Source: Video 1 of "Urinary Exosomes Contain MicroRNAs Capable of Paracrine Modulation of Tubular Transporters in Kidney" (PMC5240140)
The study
The authors isolate exosomes (small membrane-bound vesicles) from the urine of healthy volunteers, sequence the small RNAs they carry, and test what exposure to these exosomes does to cultured human kidney epithelial cells.

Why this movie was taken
It is the exosome-treated sample of a live-imaging test; a separate movie shows the control, dye without exosomes. Human collecting duct (HCD) cells, plated to 70-80% confluence, are in serum-free medium at 37 °C. Blue is Hoechst, marking cell nuclei. Green is PKH67, a fluorescent membrane dye used to label pooled, washed urinary exosomes before they were added. Cell outlines are not labelled. Single field, Zeiss LSM780 confocal microscope, about 2 h in total. The methods say an image every 5 s, but many frames in the file seem to be repeats, so the true interval between distinct frames is uncertain. No clock or scale bar is seen in the first and last frames.

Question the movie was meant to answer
Where is the green signal relative to the cells, and does its amount or position change over the recording?

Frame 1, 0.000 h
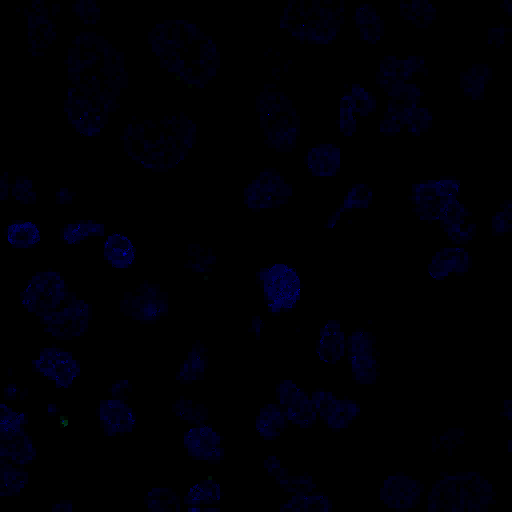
The collecting duct epithelium lines the last stretch of the kidney tubule, where its cells adjust water and salt before urine leaves. Its luminal face is bathed in fluid carrying exosomes, many probably shed by cells upstream, so these vesicles could deliver proteins and small RNAs from one nephron segment to another. In other cells, exosomes bind the surface and are mostly endocytosed into endosomes and lysosomes, with some perhaps fusing and releasing cargo. Here HCD cells meet pooled urinary exosomes whose membranes carry PKH67. The dye reports labelled lipid, not RNA delivery, and it can also form particles of its own or pass into other membranes.

At the start, the cells have taken up or bound little detectable exosome label: PKH67 appears only as a few faint puncta, the clearest lying between nuclei and others near nuclear margins. Without outlines, these could be inside cytoplasm, on the surface or between cells. Hoechst shows a subconfluent, uneven population, with large, dim, finely textured nuclei beside smaller, brighter or lobed ones. The compact, brightest nucleus near the centre may have condensed chromatin, from stress or division, or simply lie better in focus. The test is whether PKH67 now accumulates around these nuclei.

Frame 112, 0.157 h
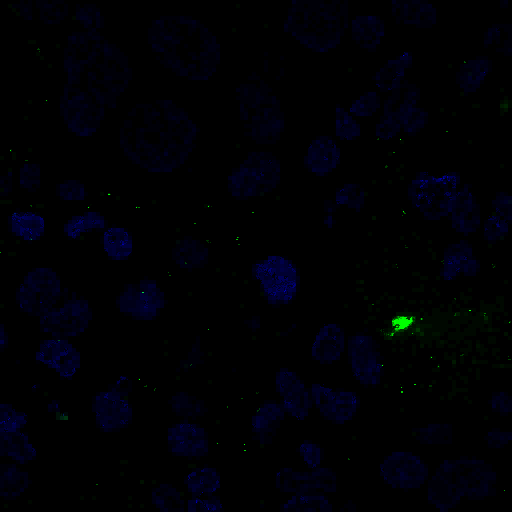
Labelled material is now reaching the HCD cells, probably by diffusing and settling from the medium, since PKH67 puncta appear across the field within about three minutes and then multiply. Most change position between frames, as expected for particles still free or loosely held. One stays over the same nucleus left of centre from about 0.08 h, so it may have bound the cell surface above it or lie inside the cell.

Between 0.08 and 0.10 h a PKH67 clump roughly half a nucleus wide arrives in a gap between nuclei and stays, with a faint haze beside it. Exosomes are typically about 100 nm across, so this is probably an aggregate of vesicles or dye that landed and stuck; uptake would build up more gradually. A second clump passes briefly at the field's edge.

The original patch at lower left barely changes as new label arrives, so I now suspect background or debris rather than early exosome binding.

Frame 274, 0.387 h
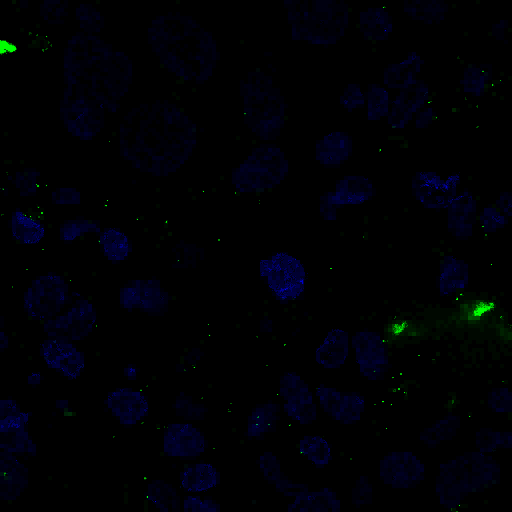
PKH67-labelled material is starting to settle on or between the HCD cells as well as pass over them. Countable puncta rise from about 40 to 60, and the share that stays in place for about 15 s doubles, from roughly a fifth to two fifths. Loose groups now recur beside a nucleus near the left edge and below the original clump, and a few lie over a nucleus at lower centre. Repeated presence in one neighbourhood suggests local capture, by surface binding or early endocytosis, although most individual puncta still shift or vanish. The punctum over the nucleus left of centre holds its place until about 0.18 h and is gone by 0.21 h, so it probably detached or left the focal plane.

The first clump fragments and shrinks while a second appears nearby at about 0.27 h and enlarges, with PKH67 haze spanning the gap. They may be parts of one tilted aggregate crossing the optical section, rather than one cell clearing dye and another taking it up; several nuclei also change outline, consistent with focus drift or cell movement. A third clump arrives at the upper-left edge at about 0.20 h and stays. No continuous perinuclear accumulation is evident yet.

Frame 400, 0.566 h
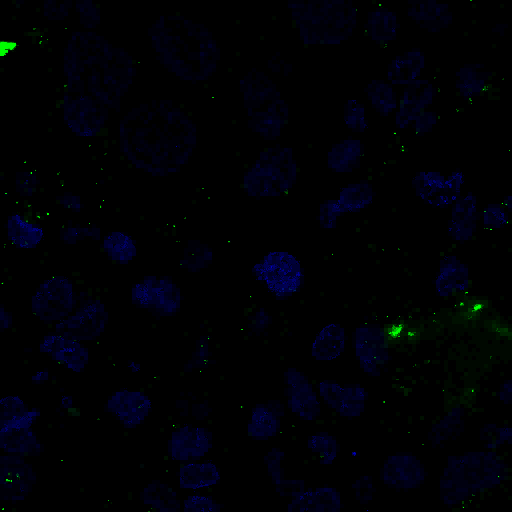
The HCD cells are now holding PKH67 in more neighbourhoods, though individual particles still shift. Puncta keep recurring beside the left-edge nucleus and near the upper-left clump, and a new loose group forms below the upper-right nuclei from about 0.45 h. This pattern fits vesicles captured on membrane or carried in endosomes moving through cytoplasm, but without outlines neither can be confirmed. The puncta over the lower-centre nucleus have gone, so not every site retains label.

The right-hand clump shrinks, grows again by 0.54 h, then shrinks, so its earlier enlargement was probably focus or movement rather than steady exosome accumulation. The haze beside it spreads downward over a broad, cell-sized area with scattered puncta. One cell's membranes may be gaining dye, or out-of-focus aggregate may be contributing.

Neighbouring nuclei shift in different directions, which suggests that cells are moving individually, beyond any focus drift. The bright central nucleus stays compact, with no sign of division.

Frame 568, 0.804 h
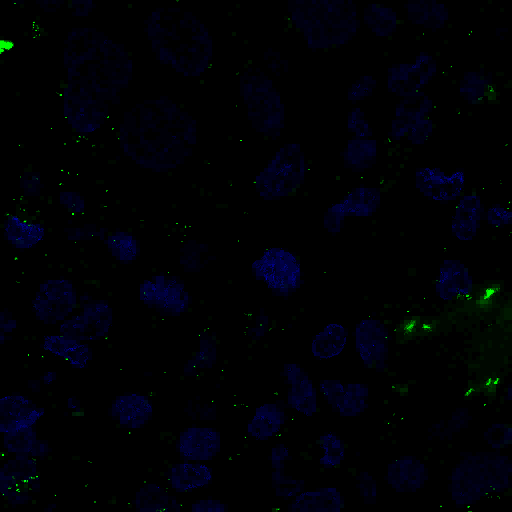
The HCD cells are retaining PKH67 at more sites, consistent with continued exosome capture. Puncta around the lower-left nucleus grow from a few to a dense group by 0.804 h, and others gather beside the large upper-left nuclei. Such neighbourhood build-up would fit surface binding followed by endocytosis, with endosomes collecting near the nucleus. Those overlapping a nucleus probably lie above or below it, not inside. Capture is uneven: the loose group below the upper-right nuclei thins again.

A new pair of clumps appears by 0.606 h at the lower side of the hazy area and stays. With the other two, it now partly rings that haze, which suggests label along the margin of one large or raised cell, or parts of a single aggregate; no clear nucleus inside settles which. The upper clump almost vanishes at 0.685 h, then regrows, so focus or movement still affects its size. Nuclei keep shifting individually, so the cells probably remain motile.

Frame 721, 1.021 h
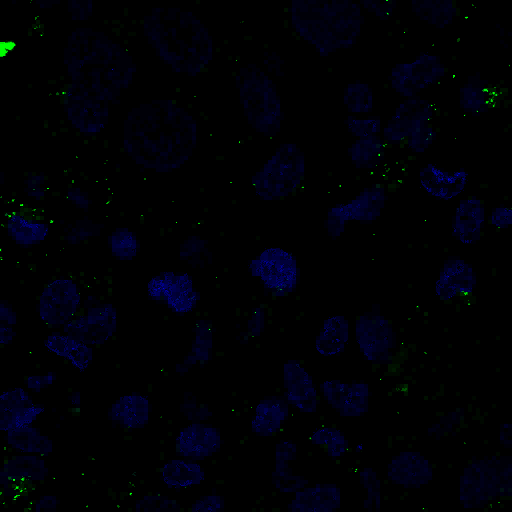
The HCD cells are now gathering PKH67 as clusters of small puncta beside particular nuclei, although the overall number of puncta levels off. The group beside the far upper-right nucleus grows from a few puncta to a dense cluster, the left-edge and lower-left groups keep filling, and the group below the upper-right nuclei, which had thinned, returns. Repeated off-centre clustering next to a nucleus probably reflects endocytosed label collecting in perinuclear endosomes or lysosomes, which in other cells travel along microtubules toward the centrosome (PMC9452499); surface-bound vesicles remain possible.

The large hazy structure behaves differently. Its upper clump is lost between 0.840 and 0.877 h and its lower pair by about 0.913 h, while the left clumps merge, move down alongside a nucleus and vanish by 1.021 h. A small cluster at the lower margin of the right-hand nucleus, previously almost touching the upper clump, stays behind, so it is probably held by that cell. Nearby nuclei and the upper-left clump also remain visible, so general focus loss or bleaching is unlikely. A loosely attached aggregate or raised cell probably shifted out of the optical section. This weakens my earlier suggestion that the haze was a cell's membranes gaining dye.

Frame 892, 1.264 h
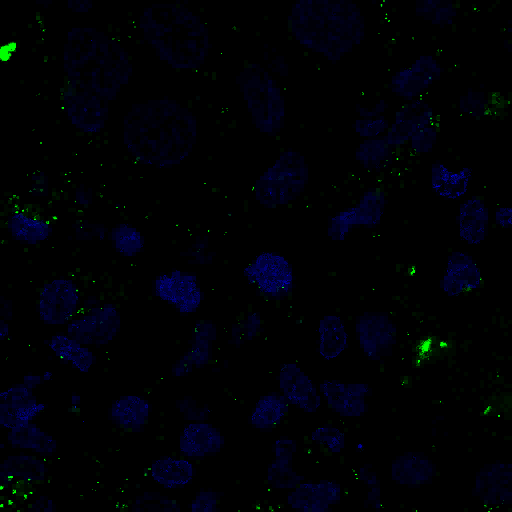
The HCD cells are accumulating PKH67 again after the pause around 1.0 h: countable puncta rise from about 115 to nearly 150 between roughly 1.1 and 1.26 h. The left-edge cap grows most clearly, by about two thirds, while staying on the same side of its nucleus, and the group between two left-hand nuclei, already recognisable by about 1.13 h, also grows. Filling of existing sites fits continued endocytosis feeding the same perinuclear endosomes or lysosomes, though binding of more vesicles at the surface would look similar.

Not every site gains. A small cluster at the lower margin of the right-hand nucleus persists and shifts with it but dims by the end, and the far upper-right cluster fluctuates and fades to haze, so I read both as partly leaving focus rather than as dye being cleared.

The large PKH67 aggregate re-emerges near where it vanished: an elongated body returns by 1.183 h, brightens by 1.223 h and has a smaller companion beside it by 1.264 h. This repeats the two-part form of the pair lost earlier, and one of the lower clumps reappears too, so the same material has probably re-entered the optical section. Growth this fast argues against uptake by a cell.

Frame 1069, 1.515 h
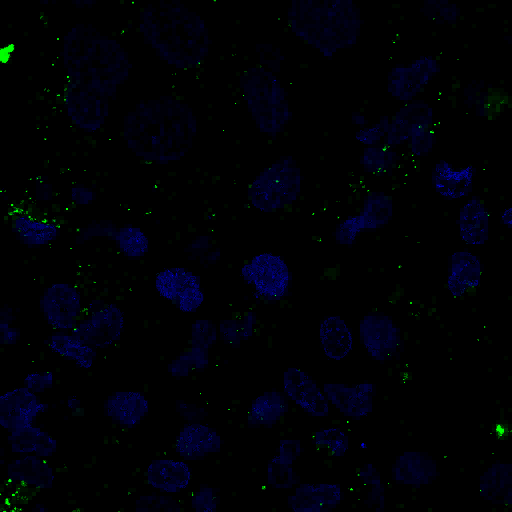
The HCD cells are redistributing PKH67 among established sites, with no clear overall rise in small puncta, so capture may be slowing or roughly matched by loss from the optical section. The cap beside the left-edge nucleus still grows, by about a third, and moves with that nucleus as it shifts inward. Label also increases beside the large upper-left nuclei, including the notch between two lobes of one. The lower-left group and the cluster between two left-hand nuclei hold, while the one under the right-hand nucleus stays dim. One-sided caps fit endosomes or lysosomes collecting on one side of the nucleus, although surface-bound vesicles could look similar. The far upper-right cluster sharpens into dense puncta and then blurs, which supports drift through focus rather than clearance.

The large aggregate pair dims but lasts until about 1.38 h, leaves only a faint blur at 1.39-1.40 h and is gone by 1.42 h, while neighbouring nuclei stay visible. That blur suggests it moved out of the optical section rather than being digested. Another clump emerges near the lower-right edge as a blur at about 1.37 h, is bright by 1.431 h and then wavers in position and sharpness, so it is probably a loose particle crossing focus rather than uptake.

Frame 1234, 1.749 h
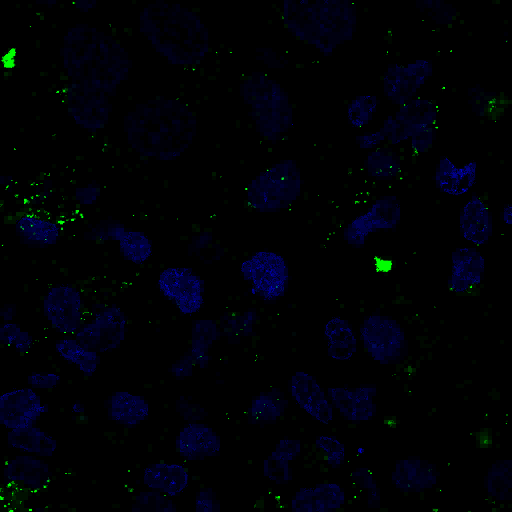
The HCD cells are gaining PKH67 again: small puncta cover roughly 10-15% more area by 1.749 h than at 1.515 h. The cell at the left edge contributes clearly, as its cap of puncta grows by about a quarter and spreads along and away from one side of the nucleus, clearest from 1.671 h. This probably reflects endosomes or lysosomes receiving more endocytosed label, though newly bound surface vesicles could add to it. The clusters at lower left and under the right-hand nucleus persist. Beside the large upper-left nuclei the outlying puncta thin and return, while the group in the notch of one nucleus stays, so label held close to a nucleus is more stable than label farther out.

The large PKH67 clump between nuclei right of centre was not captured suddenly: a faint blur drifts through that gap from about 1.515 h, sharpens and blurs repeatedly, and is bright by 1.749 h. An unattached aggregate is probably moving into the optical section, which strengthens that explanation for the earlier clumps. The lower-right clump blurs by 1.555 h and then fluctuates, so it too is probably crossing focus. The far upper-right haze resolves into puncta again, also without implying new uptake.

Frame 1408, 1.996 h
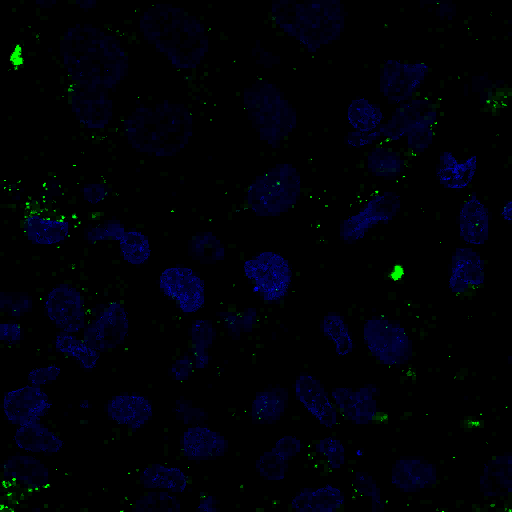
The left-edge HCD cell is carrying its PKH67-labelled material with it: as the nucleus moves inward by about a fifth of its own width, the cap of puncta follows and sits in a shallow hollow on the same side of the nucleus. This strengthens the case for endosomes or lysosomes gathered beside the nucleus, perhaps near the centrosome, although surface-bound vesicles could also travel with the cell. The cap holds the level it reached at about 1.75 h, so its net filling has probably paused. Label also stays at lower left, under the right-hand nucleus and in the notch of a large upper-left nucleus, with no clear overall rise.

The large aggregate right of centre behaves like a loose particle. It turns and shifts by about a tenth of a nuclear width between frames some 15 s apart, dims to a fragment at 1.831 h and is back by about 1.85 h, too reversible for uptake or digestion. The lower-right clump likewise alternates between blurred and sharp.

After two hours, HCD cells probably hold exosome-derived label unevenly, mostly beside certain nuclei. Confirming internalisation needs membrane or endosome markers and optical depth, because this plane cannot separate vesicles inside a cell from vesicles stuck to its surface.

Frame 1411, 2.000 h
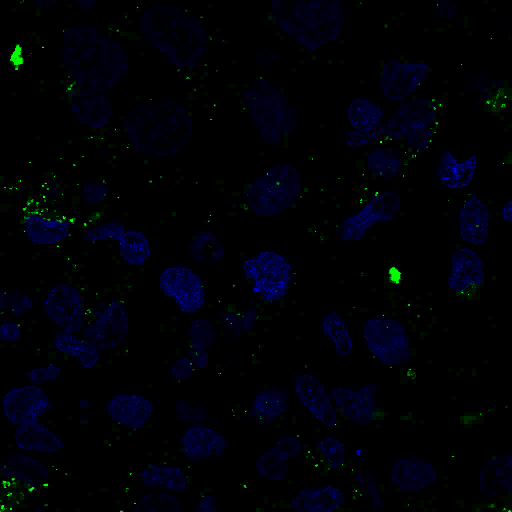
The HCD cells do not visibly change their overall PKH67 load over this last step, only about 14 s by the labels. The cap still sits in the hollow of the left-edge nucleus, and the groups at lower left, under the right-hand nucleus and along the outer side of an upper-right nucleus also hold. Individual puncta within them rearrange while each group stays put, as expected for endosomes jostling in a confined region beside the nucleus, although surface-bound vesicles or flicker could look the same.

The larger material is less settled. The aggregate right of centre shifts slightly and changes outline, while the lower-right clump and a smaller patch beside a nearby nucleus both blur. Neighbouring nuclei stay visible, so these particles are probably moving through the optical section; digestion would be unlikely to act this fast. The movie therefore ends with patchy, cell-associated label, with internalisation probable but unproven.

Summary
Collecting duct cells can meet exosomes in urine, and cultured collecting duct cells take up labelled proximal tubule exosomes within an hour (PMC5089749). Here HCD cells begin with almost no detectable PKH67. From 0.038 h labelled particles arrive across the field, mostly unsettled; by about 0.25 h roughly two fifths stay in place for 15 s, twice the early share. From 0.39 h puncta recur near certain nuclei, and by 0.80-1.02 h they form clusters at the lower left, left edge and far upper right. Small-puncta load rises unevenly over the recording: quickly to about 0.85 h, flat to 1.1 h, up to 1.26 h, flat to 1.5 h, then up to about 1.8 h and flat. The left-edge cap grows nearly threefold between 1.02 and 1.85 h and follows its moving nucleus, which suggests cell-associated label, probably in perinuclear endosomes or lysosomes. Most large clumps appear, blur, turn and vanish too abruptly for uptake or digestion; they are probably loose aggregates crossing the optical section. Nuclei shift individually, so the cells probably remain motile, and I saw no division.

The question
The movie answers this partly. Countable PKH67 puncta rise from almost none at 0.000 h to about 80 at 0.566 h, 115 at 1.02 h, 147 at 1.26 h and 168 near 2 h, and become clustered beside particular nuclei. The control with dye but no exosomes, in a different field, has about 7 puncta at 0.75-1.0 h and 14 at 1.7-1.95 h, over ten times fewer than here, and shows no comparable dense clusters beside nuclei. So most small puncta here depend on the exosome preparation rather than free dye alone, if dye dose and imaging settings matched. Large clumps also occur in the control, so dye particles may explain some here. Proteins and lipoproteins in vesicle preparations can also carry PKH67 into cells (PMC5699187), and dye alone does not exclude that. The change in amount and position is clear, but without outlines or depth, internal and surface label cannot be separated; puncta overlapping a nucleus may be above or below it. Nor does label show RNA delivery. Timing depends on frame labels.

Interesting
First, neighbouring cells hold very different amounts: the left-edge and lower-left cells gather dense groups while the compact central nucleus has few puncta nearby. Cells may differ in receptors, endocytosis or cell state, or simply in focal depth. I am fairly sure of the pattern, not the cause. Z-stacks with a membrane marker, then per-cell uptake against differentiation markers, would test it.

Second, label collects in nuclear hollows: the left-edge cap lies in one at 1.021 and 2.000 h, and a group persists in the notch of a large upper-left nucleus. Organelles around the centrosome might indent the nucleus, and nutrient withdrawal is known to draw lysosomes toward it (PMC9452499), so serum-free medium might contribute. But a right-hand nucleus becomes deeply notched without label in its notch, so label need not be the cause. Confidence is low to moderate. Centrosome, LAMP1 and lamin markers, with microtubule disruption, would test this.

Third, nuclei vary greatly in size and some are lobed from the start, perhaps reflecting polyploidy, stress or overlap. The control also has one very large nucleus and several lobed ones, so exosomes are unlikely to be needed. Nuclear brightness is a poor guide: one nucleus left of centre brightens abruptly at 0.043 h and dims by about 0.085 h, probably because its height relative to the focal plane changes. Confidence in the cause of the size differences is low; DNA-content measurement, lamin imaging and death markers would distinguish them.

